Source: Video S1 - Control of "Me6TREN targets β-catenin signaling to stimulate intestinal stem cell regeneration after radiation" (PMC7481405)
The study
The authors test whether the small molecule Me6TREN (Me6) affects intestinal stem cells and crypts, using irradiated mice, a rat crypt cell line and organoids grown from mouse small intestine crypts embedded in Matrigel.

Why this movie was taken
It is the untreated half of a pair; the other file shows organoids with Me6 added. Here small intestinal organoids from normal mice are in standard organoid medium without Me6; no irradiation is mentioned for this video. Single panel, greyscale transmitted light, no fluorescent marker; the exact contrast method is not stated for the video. One organoid lies near the centre. The supplement says imaging ran from day 4 to day 7 of culture, but the red clock at top right runs from 00:00:00 to about 21:30:01 (read as h:min:s), which over 130 frames is about 10 min per frame; which part of days 4 to 7 is shown is unsure. No scale bar is visible.

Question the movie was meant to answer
How do the size and shape of an organoid in standard medium change, if at all, over the recording, for comparison with Me6?

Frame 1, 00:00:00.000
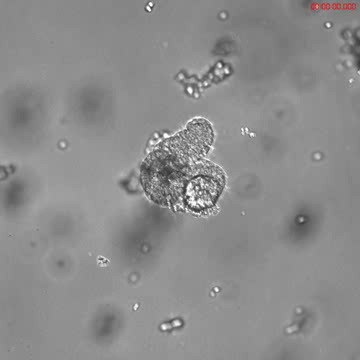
A small intestinal organoid is a closed, single-layered epithelium, with its basal side against Matrigel and its apical side facing a lumen. In organoids of this kind, Lgr5-positive stem cells and the Paneth cells that support them occupy budding crypt domains, kept active by Wnt, EGF and BMP-inhibiting signals. Their daughters move toward the villus-like body, differentiate into absorptive and secretory cells, and are eventually shed into the lumen as they die. Growth therefore depends on division outpacing loss, while shape depends on crypt budding and on fluid pumped into the lumen. This recording sets the untreated baseline for both, against which Me6 will be judged.

The organoid has already left the simple cyst stage: a blunt, finger-like outgrowth, probably a crypt bud, projects from a body of two broad, rounded lobes. Its smooth, sharp outer edge suggests an intact epithelium over most of the surface. One lobe holds a round, dark-rimmed compartment with bright granular contents, probably a lumen containing shed cells, while the darker patch in the other may be packed debris or simply thicker tissue. The small refractile clusters nearby are probably dead cells left from crypt isolation. Without markers, stem and Paneth cells cannot be identified.

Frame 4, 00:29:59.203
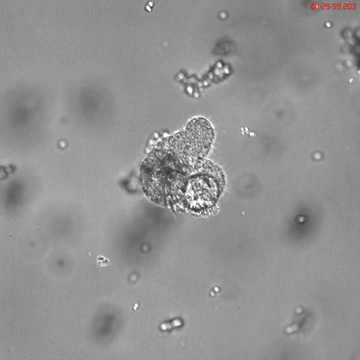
Over this half hour the organoid holds its size and overall shape: the bud and both lobes keep nearly the same outline. That is expected if growth comes mainly from division, because crypt progenitors in mouse intestine take roughly half a day to a day per cycle. The steady outline also gives no sign of marked net swelling or collapse, as a large change in luminal fluid could cause.

The interior is less still. The granular contents of the round compartment rearrange, its rim pales on the side facing the larger lobe while keeping its size and roundness, and a dark curved line toward the other lobe grows clearer. Shed material shifting in a lumen, with the surrounding epithelium slightly changing position, would probably explain this. The line could be a fold or part of a lumen boundary linking the lobes, but a small focus change could also sharpen it, so a connection is not established.

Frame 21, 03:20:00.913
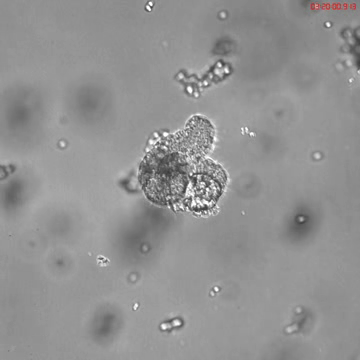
The organoid is slowly remodelling, with little net growth in nearly three hours. Both lobes bulge outward by only a few percent while the surrounding debris stays in place, so the change is not stage drift. Such a small gain could come from a little extra luminal fluid, cell division or flattening of the wall, and outline alone cannot separate these.

The bud tip extends slightly and the notch on one flank of it becomes clearer, though its contour varies along the way. In other intestinal organoids, apical constriction in the crypt and basal constriction at its neck help shape buds; something similar may be acting here, but no new bud has formed.

The lumen-like compartment repeatedly changes from round to more angular and its contents keep shifting, consistent with a pliable wall around loose shed material. The dark patch in the other lobe gathers into a rounder area, perhaps a second lumen or fold. The line between lobes does not persist as a clear continuous feature, weakening the case for a connection.

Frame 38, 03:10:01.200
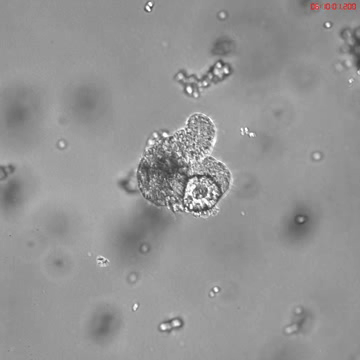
The organoid remodels and enlarges slightly over these 2 h 50 min, up to clock 06:10, its outlined area gaining about 3 to 4%. The lobe with the lumen-like compartment bulges outward a little more, while the other lobe and the bud tip gain only slightly. Cell division and fluid pressure could both contribute to this uneven expansion. The bud keeps its blunt shape and no second bud is established.

The main change is inside the compartment, where a granular ring around a darker centre appears within the first half hour, stays in place, and becomes bright and sharply defined toward the end, within a sharper rim. Shed cells may be clumping centrally in luminal fluid. Alternatively, the ring itself could be epithelium around a small lumen, as in a bud seen end-on, and its fixed position makes the earlier reading of the whole compartment as lumen less secure. The compartment widens by only 1 to 2%, which argues against strong fluid swelling there.

The other lobe's dark patch loses its rounded outline but darkens and covers slightly more of the lobe. Shed cells accumulating inside would fit, as dead cells are extruded into the lumen in other mouse intestinal organoids (PMC9079111), but thicker tissue or a focus change could look the same.

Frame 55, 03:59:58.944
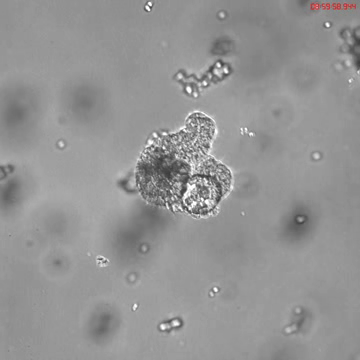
The organoid keeps reshaping and continues to grow slowly over these 2 h 50 min, to clock 09:00. Its outlined area gains about 4% and both lobes edge outward, so added cells, luminal filling or wall flattening now exceed any loss in projection.

The bud's flank facing the lumen-bearing lobe becomes more hollowed and the cleft there opens out, while the tip ends as a slightly narrower cap. The opposite notch fades and returns along the way, so this looks like a pliable epithelium shifting its tension, probably through actomyosin, rather than steady neck constriction. The tip advances only slightly.

Inside the round compartment, the ring and its dark centre persist throughout, although the ring ends less bright and more broken. The dark centre widens by roughly a quarter while the ring around it thins slightly, and the compartment as a whole widens by about 5%. A fixed centre that slowly opens favours epithelium around a small lumen, perhaps a bud seen end-on, over loose shed cells. A slow change in the level at which the dome is cut by focus could give a similar picture.

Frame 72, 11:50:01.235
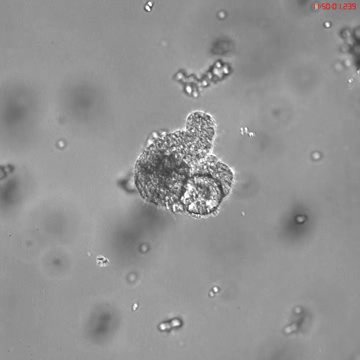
The organoid is still remodelling, with about 2% more outlined area over the 2 h 50 min to clock 11:50. Both lobes shift outward by only a sliver and the bud tip does not clearly advance. Cell production, luminal filling and loss all act on this outline, so it cannot show how closely division and death are balanced.

The bud's flank facing the lumen-bearing lobe fills out from hollow to nearly straight, while the notch on the opposite side fluctuates but ends sharper. The bud therefore looks more finger-like without lengthening. Shifting epithelial tension probably explains this better than division alone, and the filling of the hollow fits the reversible shape changes seen earlier.

Inside the round compartment, the dark centre stays in the same place and its edge becomes less distinct by the end, but it widens by about a fifth as the surrounding ring thins. The compartment itself widens by 4 to 5%, faster than the body. A lumen slowly opening inside a columnar wall would fit, whether through fluid, shed contents or added cells. The growth is gradual rather than a marked swelling, and a shift in the level of focus through a dome remains possible.

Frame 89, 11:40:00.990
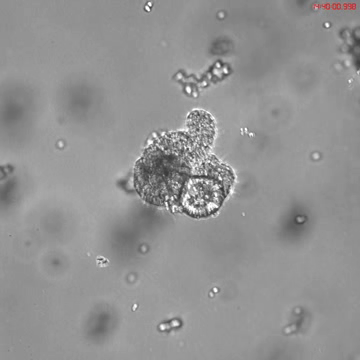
The organoid edges outward over these 2 h 50 min, to clock 14:40, its outlined area gaining about 4%, still with no new bud. The bud tip advances slightly and both lobes gain a little, while nearby debris stays put. The bud's flank facing the compartment-bearing lobe hollows early, then straightens again, another reversible shape change that probably reflects shifting epithelial tension.

The round compartment changes most. After the first hour its bright ring sharpens and shows fine radial stripes, especially along the outer margin. Radial stripes are what columnar cells would give, so I now favour epithelium around a lumen seen end-on, perhaps a bud pointing along the viewing axis. The granular centre widens by about a fifth and the striped wall thins by about an eighth, while the compartment's outer diameter grows about 5% and its rim ends more angular, reaching past the fringe of small bodies at the organoid's edge. A wall that thins as its lumen widens points to luminal filling as well as any division. Lumen volume and crypt shape are linked in other intestinal organoids (PMC11999871), but a focal level moving through a dome could contribute, and without markers crypt identity stays unproven.

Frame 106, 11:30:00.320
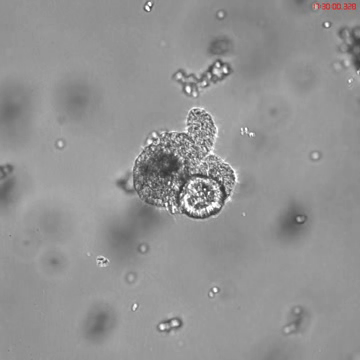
The organoid again reshapes more than it grows over these 2 h 50 min, to clock 17:30, gaining about 2% in outlined area. The round compartment changes from angular to nearly circular, mostly in the second half, and widens by only about 3%. Its radially striped ring becomes more continuous around a granular centre, supporting the reading of columnar epithelium around a small lumen seen end-on. The wall now keeps its thickness. Rounding could come from modest luminal pressure or more even actomyosin tension, but there is no marked swelling. In the last half hour a small dark, rounded body becomes distinct at the inner edge of the ring, possibly a shed or dying cell.

In the larger lobe, the dark patch darkens and condenses over the last hour into a compact, rounder mass while the lobe's edge smooths. Shed cells packing together in a central lumen would fit, but focus could contribute.

The bud tip tapers and advances only a sliver. The cleft between the bud and the compartment-bearing lobe sharpens, marking their boundary more clearly, probably through local epithelial folding. No new side bud emerges from the outline.

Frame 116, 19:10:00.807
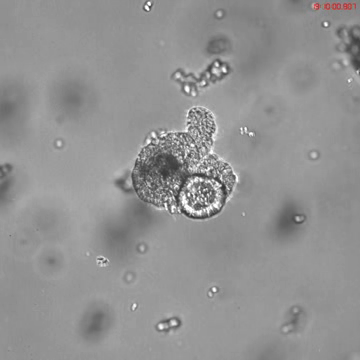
The round compartment keeps relaxing toward a circle while the rest of the organoid grows little over this 1 h 40 min, to clock 19:10. It turns slightly angular early on, then rounds up and widens by about 3%, mostly on the side away from the larger lobe. Its striped ring becomes more even around a fuller granular centre. Columnar epithelium around a lumen still fits best. Mild luminal pressure or more uniform actomyosin tension could round it, but a slight change in the plane of focus could also make it look wider. The small dark body at the inner edge of the ring stays in the same place, so it behaves as a settled object rather than as freely drifting contents.

In the larger lobe, the dark mass looks rounder but keeps almost the same extent and darkness. Shed cells held within a lumen would fit, with no sign of release to the outside.

The bud keeps its length, but its flank nearest the compartment-bearing lobe hollows slightly toward the base, another shape change of the kind that has reversed before. No new bud appears.

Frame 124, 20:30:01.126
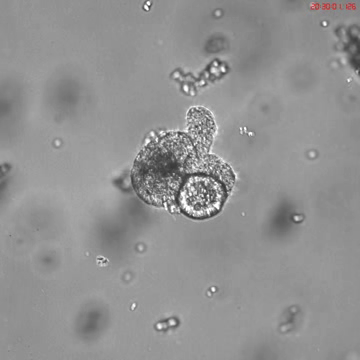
The organoid keeps rearranging its folds, with growth of only about 1% in outlined area over these 80 minutes. The larger lobe becomes rounder beside the bud, and the curved boundary running inward from the notch at the bud's base, already faintly present at the start, grows longer and clearer, separating the two more plainly. A deepening epithelial fold, probably shaped by actomyosin tension, would fit, although overlapping tissue coming into focus could also reveal it. The bud narrows slightly toward its base but does not lengthen, so this is not yet evidence of crypt growth.

The dark mass in the larger lobe keeps its extent and becomes slightly softer at its darkest core. Packed luminal contents or thicker tissue both fit such a stable mass, and no clear gathering or dispersal occurs.

The round compartment widens by about 2%, more than the organoid as a whole, and keeps its striped ring. The small dark body remains near the inner edge of that ring, possibly a shed or dying cell resting against the wall, but its identity is unproven.

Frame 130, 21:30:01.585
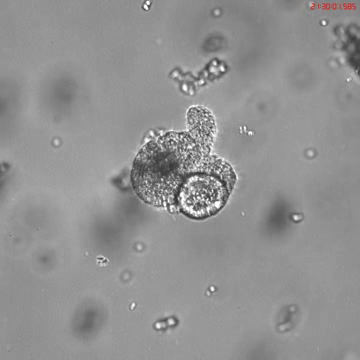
The organoid ends the recording still growing slightly: over this hour its outlined area and the round compartment each gain about 2%, while the bud keeps its length and blunt tip. The outer margin of the compartment-bearing lobe becomes slightly more pointed, probably a local shift in epithelial tension.

The curved boundary between the larger lobe and the bud's base fades from about the middle of the hour, although the outer notch remains. This weakens my reading of a deepening fold; a shallow, reversible fold or overlapping tissue leaving focus fits better. Inside the round compartment, the small dark body is still in place but less sharply outlined among shifting granules, so a shed cell remains only a guess. The ring becomes patchier as the rim widens slightly, compatible with slow luminal filling or added cells but not with marked swelling.

Across about 21.5 hours, this untreated organoid enlarges slowly, by roughly a quarter in outlined area, while remodelling repeatedly, and forms no clear new side bud in outline. Whatever adds tissue or volume has outpaced loss, but outline alone cannot separate division from luminal filling.

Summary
A small intestinal organoid is a closed epithelium around a lumen. In organoids of this kind, stem and Paneth cells occupy crypt buds, division adds cells, and older cells are shed into the lumen. Shape depends on division, luminal fluid and epithelial tension.

This untreated organoid began with a blunt bud, two broad lobes and a dark-rimmed round compartment. By 06:10 both lobes and the bud tip had edged outward, and the compartment held a ring around a small dark centre. That centre then widened steadily, and its wall became thinner and radially striped, mostly by 14:40. By 19:10 the bud was clearly finger-like and the compartment nearly circular; slow growth continued to 21:30.

Seen end to end, the body widened by about a quarter and the compartment by about a third in diameter. The bud became better separated from the larger lobe: its free flank there roughly doubled, while the opposite flank kept its length because the neighbouring lobe grew up beside it. Cell division probably contributed, but luminal filling and wall flattening could also have done so.

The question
In standard medium the organoid enlarges modestly and gradually. Its outlined area grows by roughly a quarter between 00:00 and 21:30, at about 1% per hour, with no single sudden swelling. It stays lobed; its existing bud advances and becomes more distinct, and no new side bud clearly emerges from the outline. The movie answers the question partly. Direction and shape are clear, but this is one organoid in projection, without a scale bar, over about 21.5 hours of a stated day 4 to 7 period. It cannot show whether Me6 differs, or measure stem cell activity.

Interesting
First, the round compartment widens proportionally more than the body and comes to form part of its outer edge. Between 06:10 and 21:30 its granular centre roughly doubles in diameter while the striped wall thins by nearly a third. It is probably epithelium around an opening lumen, perhaps a second crypt bud seen end-on; in the paired Me6 recording, tissue seen from the side has the same striped wall around granular contents. I am fairly confident that it is epithelium, less so that it is a crypt, and a focal level moving through a dome could exaggerate the opening. Three-dimensional imaging with E-cadherin, Lgr5 and lysozyme markers would test it.

Second, the bud becomes more finger-like while its flanks repeatedly hollow and refill. Actomyosin tension may fluctuate while division adds tissue. I am fairly sure of the shape changes, but not of the cause. Live myosin and nuclear reporters, with separate myosin and cell cycle inhibition, would separate these contributions.

Third, the dark patch in the larger lobe darkens and spreads several-fold until about 17:30, then keeps nearly the same extent. Dead cells are extruded into the lumen in other mouse intestinal organoids (PMC9079111), so accumulating shed cells would fit, but thicker tissue or focus is possible and my confidence is low. A live death dye with optical sectioning would show whether it contains dying cells.

